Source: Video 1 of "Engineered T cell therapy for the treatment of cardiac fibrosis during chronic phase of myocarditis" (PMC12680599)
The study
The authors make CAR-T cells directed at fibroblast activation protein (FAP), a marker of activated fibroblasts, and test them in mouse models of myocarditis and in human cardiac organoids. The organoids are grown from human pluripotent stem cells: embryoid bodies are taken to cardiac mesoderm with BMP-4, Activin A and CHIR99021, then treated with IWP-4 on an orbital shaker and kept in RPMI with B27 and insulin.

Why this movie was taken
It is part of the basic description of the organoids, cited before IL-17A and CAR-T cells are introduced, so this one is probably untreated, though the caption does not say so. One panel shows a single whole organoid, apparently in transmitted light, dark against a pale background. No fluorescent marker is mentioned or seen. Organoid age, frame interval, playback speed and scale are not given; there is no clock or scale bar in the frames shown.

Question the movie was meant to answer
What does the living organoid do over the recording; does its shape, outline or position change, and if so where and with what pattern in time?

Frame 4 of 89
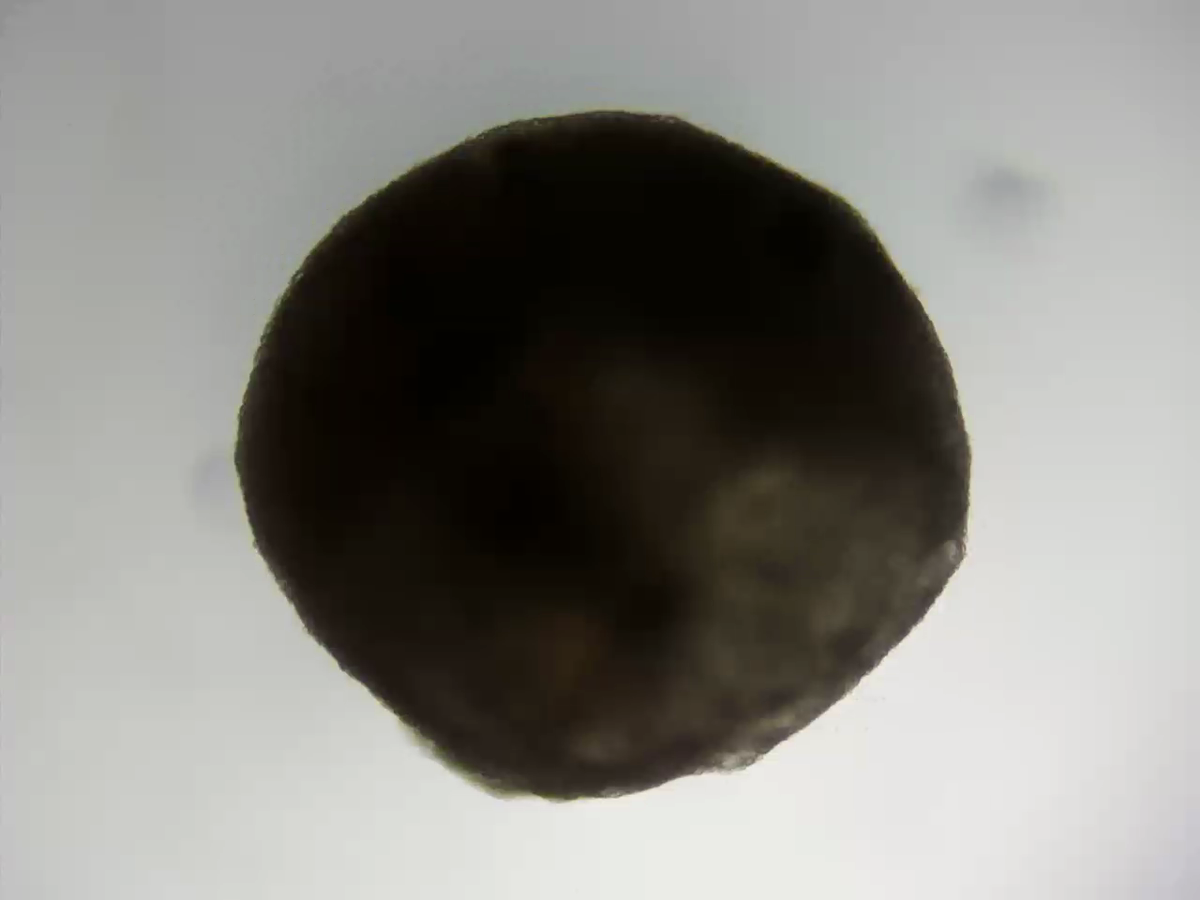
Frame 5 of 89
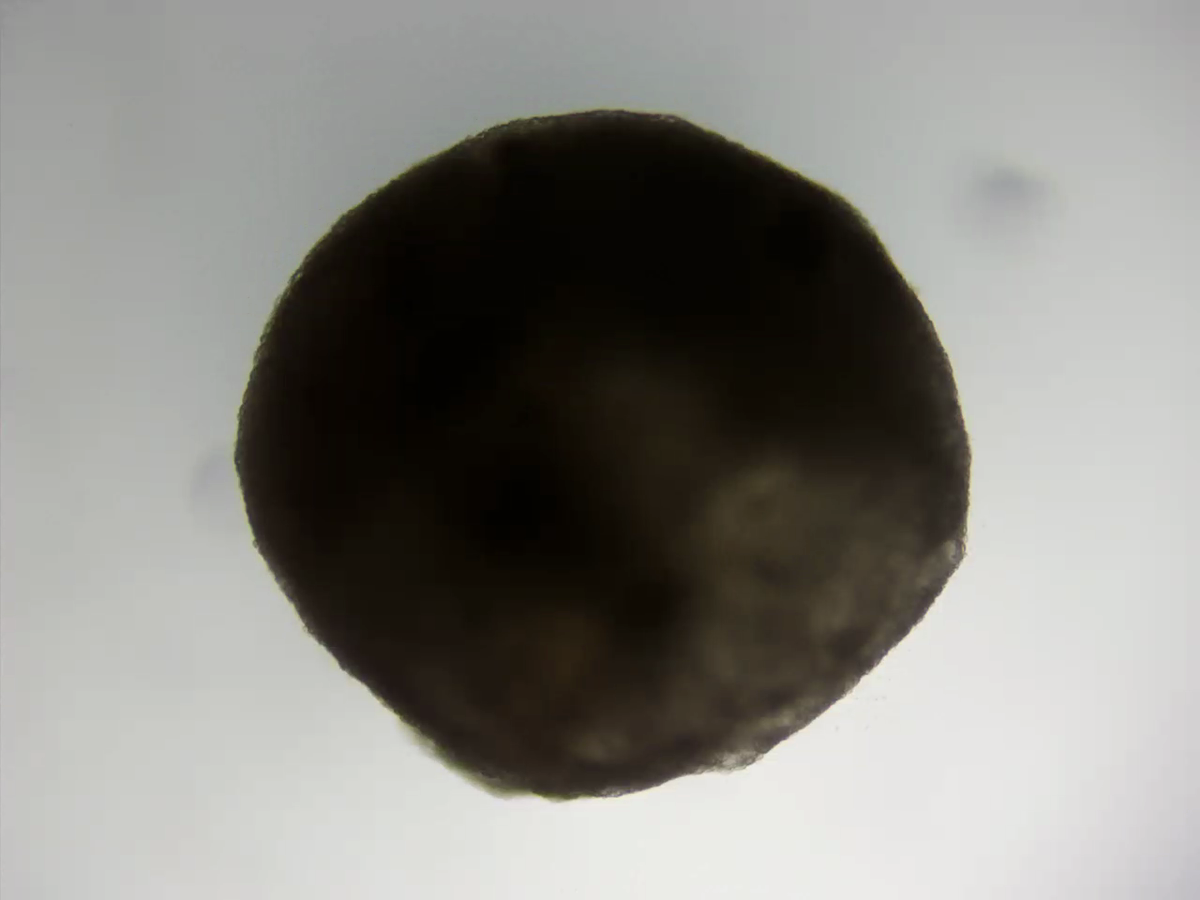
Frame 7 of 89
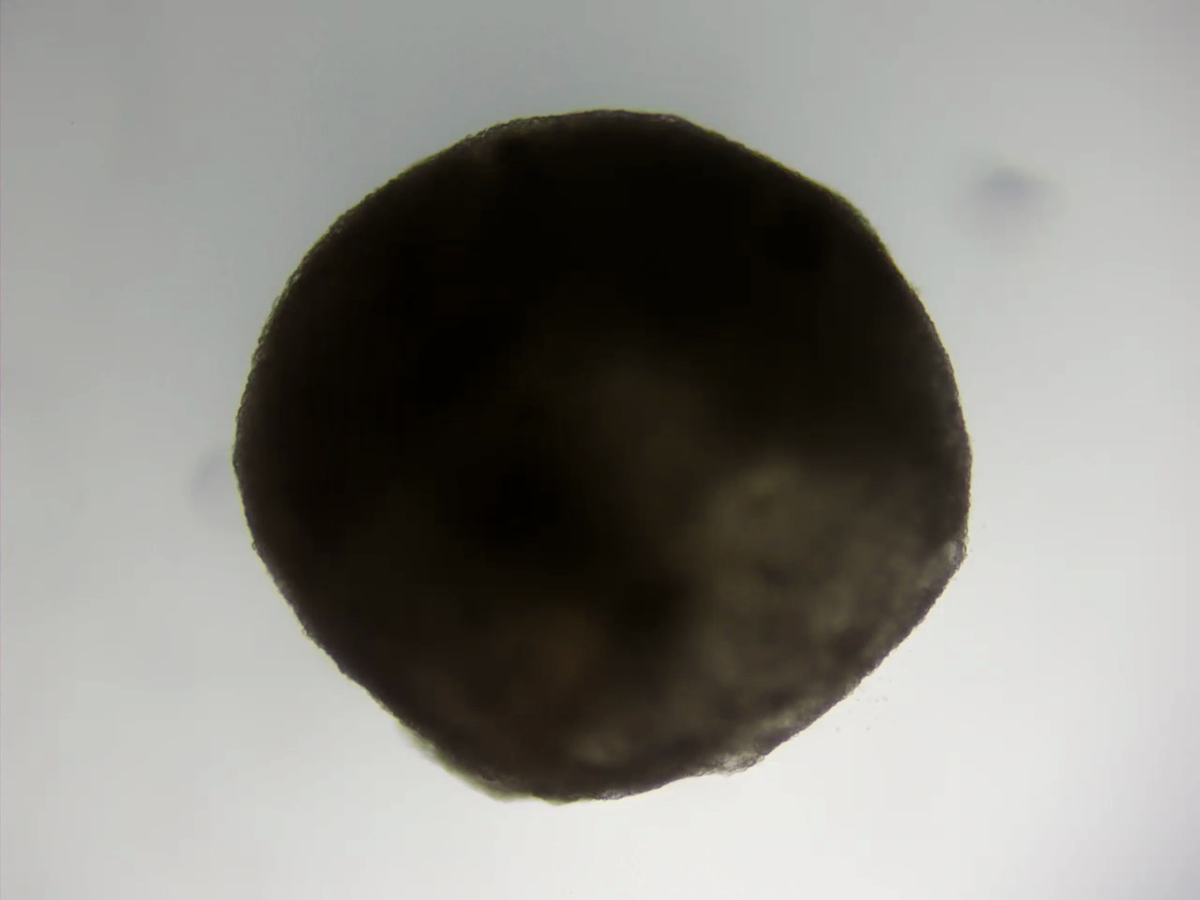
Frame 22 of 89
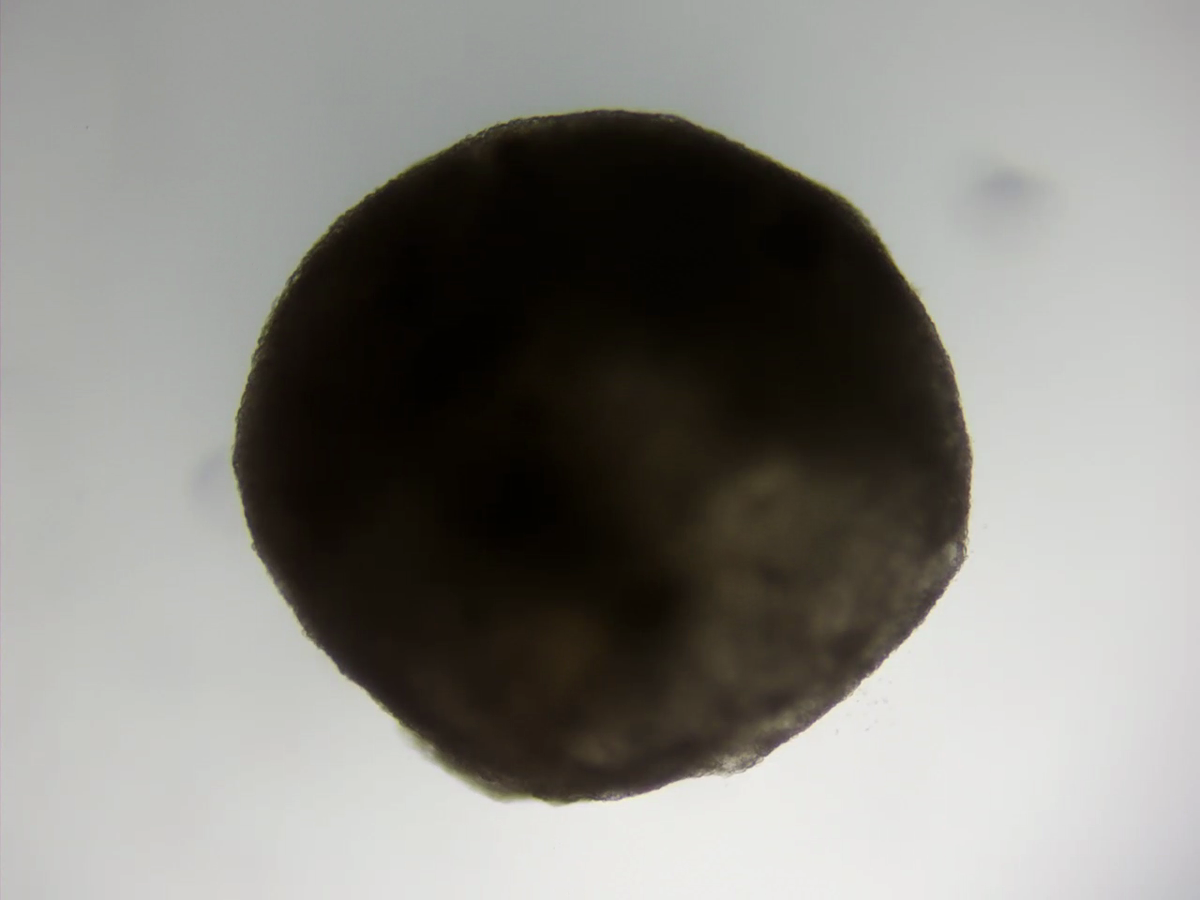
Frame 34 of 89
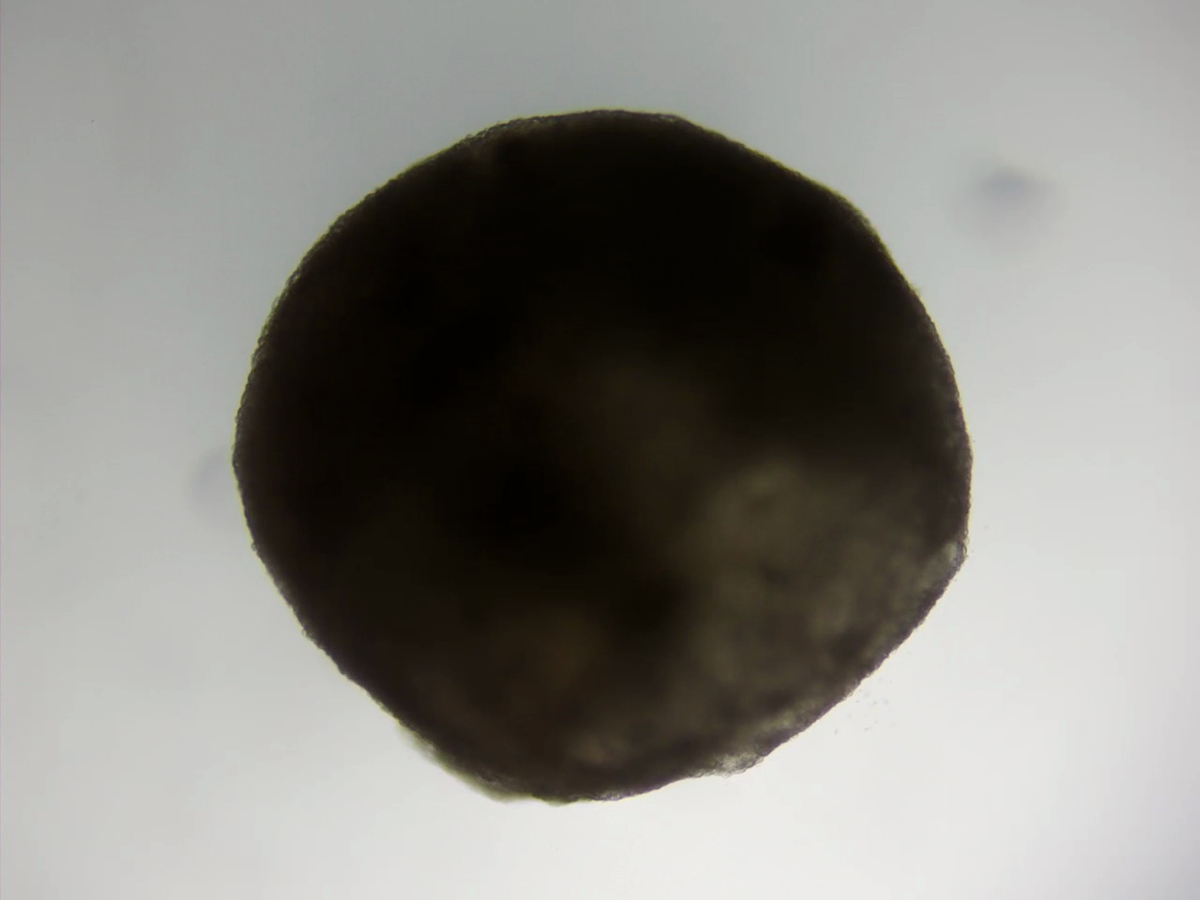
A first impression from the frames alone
The thinner sector starts its pull with the dense flank but lets go later. Seen: my measurements show the two margins drawing in together. Two frames after onset the flank keeps about half of its shift and the thinner sector's margin about 85%, and the pattern recurs over beats. Line-by-line camera exposure would shift onset and release equally and should barely separate points at a similar level, so it is a poor explanation. Inference: relaxation differs locally, through softer and more viscous tissue, slower calcium removal, a longer action potential, or fluid slowly refilling a loose or hollow region. Local relaxation differences would matter in a fibrosis model, where a whole-organoid average could hide them. The background does not mention them.

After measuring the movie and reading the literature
Beating organoid's right side lets go last
In one beating heart organoid the edge of the pale lower-right sector returned to rest later than the dark lower-left flank in 13 of 13 measured beats, but dark tissue on the right side also let go late, so the delay is not a property of the thin sector alone; its cause is untested.

The organoid beats 14 times in 89 frames, about 6.4 frames per beat. I followed its outline at sub-pixel precision and pooled beats by phase.

What cannot be tested comes first. There is one organoid, one position, no second movie and no voltage or calcium signal, and tilting out of the image plane cannot be ruled out.

The first reader's sighting holds. The margins of the pale lower-right sector and the dark lower-left flank draw in almost together (half-rise 0.07 frame apart), but the sector returns 0.38 frame later (0.27-0.59), and it is further in during late beat in 13 of 13 beats. Three edge thresholds agree. At matched picture rows onset differs by at most 0.08 frame and release by 0.26-0.58, so camera line timing is a poor explanation.

The cause is less clear. A margin moves both because tissue shortens and because the body is carried along; tangential tracking shows a bulk rise of about 2 px. Lengths between landmarks on the edge are free of in-plane carriage. By that measure the sector holds longer than the flank in 10 of 13 beats; three beats go the other way. The difference is positive for all 56 choices of boundary, though as small as 0.29 frame in one.

Late release is not peculiar to thin tissue. The dense right margin outlasts the flank in 12 of 13 beats, and the pale sector outlasts the dense right margin in only 5 of 13, that is, no difference. Shortening begins earliest at the upper left (ahead of the flank in 13 of 13).

Whether the sector starts on time is unresolved. Along its edge it starts late in 12 of 13 beats, but in 3 of 6 pairs of texture patches inside it shortening starts as early as in the flank, and still ends late. Those pairs favour the reader's 'start together, let go later'. The dense flank has no usable texture for comparison.

I therefore favour regional timing in which the right side, pale and dense, releases last (about 0.5), over thin-tissue relaxation (0.2) and tilt or roll (0.2). Mechanism is untested.

The paper says only that organoids contract rhythmically and plots no timing. Beat spread across a human cardiac organoid has been shown by video (PMC5618030), and asynchrony metrics exist for engineered tissue (PMC13492994). What is left is one new, coarsely sampled case. Turning the organoid under a fast camera with calcium imaging would decide.

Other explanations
1. Slower relaxation peculiar to the thin tissue (first reader): 0.2. For: latest margin half-fall (25 deg) is in the sector; interior patches that start on time still release late in 3 of 3 pairs (1.25-1.69), i.e. start together, let go later. Against: the dense right margin holds as long (pale longer in only 5 of 13 beats); edge shortening in the sector starts late in 12 of 13.
2. Whole-organoid translation, tilt or roll: 0.2. For: bulk rise of about 2 px; upper-left edge bulges outward while the lower edge is still in; removing translation and rotation fitted to the outline cuts the half-fall gap to 0.1-0.2 frame. Against: that fit is ill-determined on a near-round outline (it finds -1.5 px rotation, tangential tracking about 0.04); with tangentially fitted motion the late shift is 0.19 px in flank and 0.61 px in sector, and landmark lengths still differ. Out-of-plane tilt is not excluded, and could alter edge and interior lengths.
3. Fluid refilling a hollow region: 0.05. Sections of other organoids have cavities; none is located in this sector.
4. Rolling shutter, codec lag, focus or threshold: 0.05. Against: row-matched lag, near-equal margin rise, similar edge contrast, three thresholds agree, null about 0.03 px, imposed shift of 1.5/0.5 px recovered.

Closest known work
PMC5618030 (opened, passages): nearest. Video of a beating human cardiac organoid; Fig. 1D caption marks beat initiation, propagation across and culmination at the opposite end. Same: transmitted-light beat spread across an organoid. Left as new: separate onset and release by region, and dense and pale tissue on one side releasing alike. Nothing more general, since n is one organoid.
PMC13492994 (opened, passages): metrics of regional strain asynchrony and heterogeneity in 670 tethered cardiac microbundles; makes regional timing differences expected.
PMC6895104 (opened, passages): contraction origins, synchrony and propagation in beating cardiomyocyte tissue by image correlation; not organoids.
PMC13588049 (opened, passages): region-specific field potentials in millimetre-size cardiac organoids; motion from a single region of interest.
PMC9773542 (opened, passages): chambered organoids, outline area and fractional shortening only.
PMC10716988, PMC4043851 (abstracts in a check, not opened): early- and late-activated ventricular walls move differently; whole-heart analogue.

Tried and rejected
My first reading, that the sector's tissue plainly starts late, was narrowed after interior patches started on time in 3 of 6 pairs. Outline fit of translation plus rotation: implied 1.5 px rotation that tangential tracking contradicted. Tangential fit: may absorb real deformation. Patch tracking in the dark left and centre: residual about 0.5 px, too noisy, so the flank has no interior counterpart. Left debris noise near 1 px; upper-right debris moved at most 0.4 px. Sub-segment fits failed or changed between movie halves for (-10,30), (15,45) and (110,150) deg. First tangential run crashed and was repeated. Times in seconds not attempted: frame interval unknown.

